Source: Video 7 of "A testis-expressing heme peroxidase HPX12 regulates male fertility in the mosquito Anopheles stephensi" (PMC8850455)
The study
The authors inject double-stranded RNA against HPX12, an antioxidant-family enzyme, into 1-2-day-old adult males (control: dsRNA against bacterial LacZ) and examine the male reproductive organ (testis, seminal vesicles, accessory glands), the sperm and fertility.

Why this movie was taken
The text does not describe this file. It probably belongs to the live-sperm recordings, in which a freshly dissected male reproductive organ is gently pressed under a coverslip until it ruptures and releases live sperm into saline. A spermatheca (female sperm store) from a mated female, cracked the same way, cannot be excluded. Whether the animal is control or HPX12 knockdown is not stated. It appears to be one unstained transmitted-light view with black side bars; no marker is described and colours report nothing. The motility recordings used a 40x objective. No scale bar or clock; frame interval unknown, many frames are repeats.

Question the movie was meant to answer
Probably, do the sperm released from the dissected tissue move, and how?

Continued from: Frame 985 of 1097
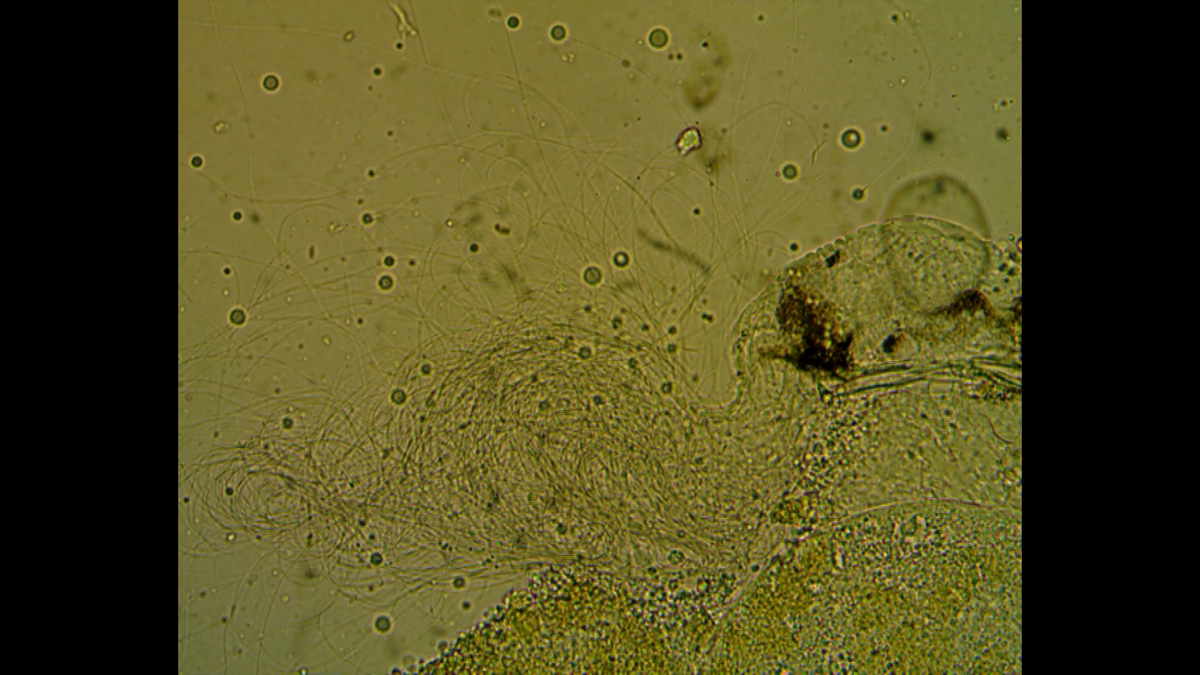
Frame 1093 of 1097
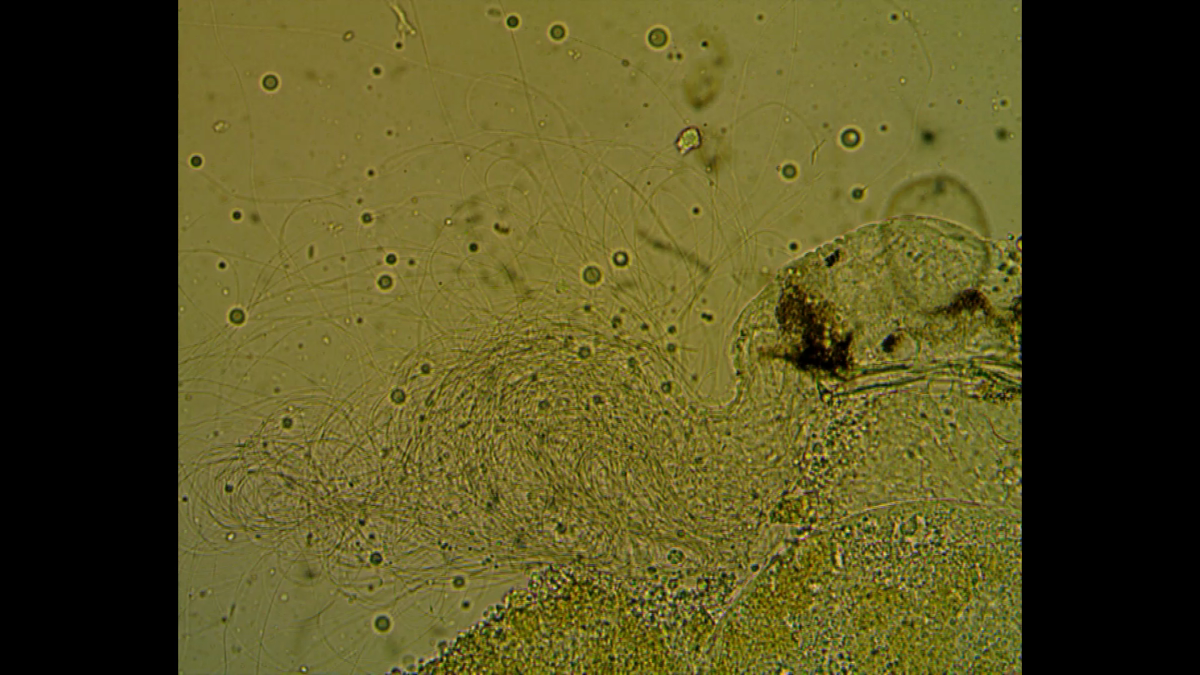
The recording ends with the mass of sperm still tangled where it was spilled and no sperm travelling in this last interval, although small droplets among the outer tails remain free to move. One above the tail fan shifts away from the mass, while another beside a larger, stationary droplet shifts slightly the opposite way, toward the lobe. Their divergence fits Brownian motion or local stirring better than a single current, so the weak flow I inferred from two particles was probably not a lasting one.

The broad swirl, the small coil and the thin loop beyond the pigmented lobe keep their courses. The straight tail left across the fringe by the sperm that swam out, and the arc pushed out beside the tail fan, are both still there, so neither cell has been pulled back as a merely stretched filament might be. A few looping tails above the swirl are easier to trace, but none carries a travelling bend.

Most of these sperm are probably stuck, entangled or quiescent, with a few at the edge able to move; small, fast beats could still be missed. Nothing here links either behaviour to HPX12 loss.

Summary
Anopheles sperm are very long cells, mostly flagellum, that males store packed together and propel by axonemal bending. Here the organ, probably a male tract, had already ruptured by frame 1. Its sperm lay in saline as a broad swirl with a smaller coil, fringed by single tails. There was no visible renewed spill. Measured against the tissue, however, the mass crept away from the opening by less than one tail's width between about frames 121 and 1093, most near the opening and least at the far coil, so a trace of outward push or slow settling probably remained.

Refocusing (frames 31-91, 547-601) accounts for the large changes of texture. At steady focus the dense swirl changed little, but the fringe moved. Free tails swayed by one to several of their own widths (frames 97-541, 601-895). One sperm left the swirl behind a dark, head-like leading end (frames 379-493), its tail trailing as a straight line to the end of the movie. A looped tail narrowed and came undone (frames 529-571), and another tail pushed out as a new arc (about 637-667). Small particles wandered throughout. The whole specimen shifted at frames 895-1003, which was not sperm movement.

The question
Partly, and for a few cells the answer is yes. One released sperm travelled lengthwise across nearly a third of the view at a fairly steady pace while droplets beside its path stayed still (frames 379-493), so it was probably swimming. The undone loop and the new arc are probably also flagella at work, though release of stored bending is possible. The great majority of sperm did not travel: compare frames 121, 541, 877 and 1093. No travelling wave could be followed along any tail, and sway of free tails can be thermal. The file holds only 183 distinct pictures, each repeated about six times, with unknown timing, so fast beats may be lost and speed and beat frequency cannot be given. Unknown treatment prevents judging HPX12's effect.

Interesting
First, a single sperm swims out of a mass that stays put (frames 379-493). The travel is certain; that the dark segment is the head and that the flagellum drives it are likely. Sperm are generally quiescent until they receive an activating signal (PMC9934393), so uneven activation, or entanglement of cells that could swim, may explain the contrast. High-speed imaging on non-stick glass, with and without accessory-gland secretion, plus a DNA stain for heads and viability dyes, would test it.

Second, a tail's loop tightens and unwinds (frames 529-571), and a new arc stops against a droplet (637-667). Pulling or pushing by the cell's own flagellum is my guess; elastic recoil is the alternative. The same preparation with motility blocked would separate them.

Third, released sperm stay aligned in nested whorls around two centres (frames 61-1093). This could preserve storage packing, or form as filaments coil during extrusion. The pattern is certain; its origin is not. Imaging intact vesicles through rupture would show which.

Fourth, a curved filament inside the tissue keeps its course as focus changes (frames 598-985). It could be a retained sperm, or a fold or tracheal branch; identification as sperm is low confidence. DNA and axonemal tubulin staining with optical sections would identify it.

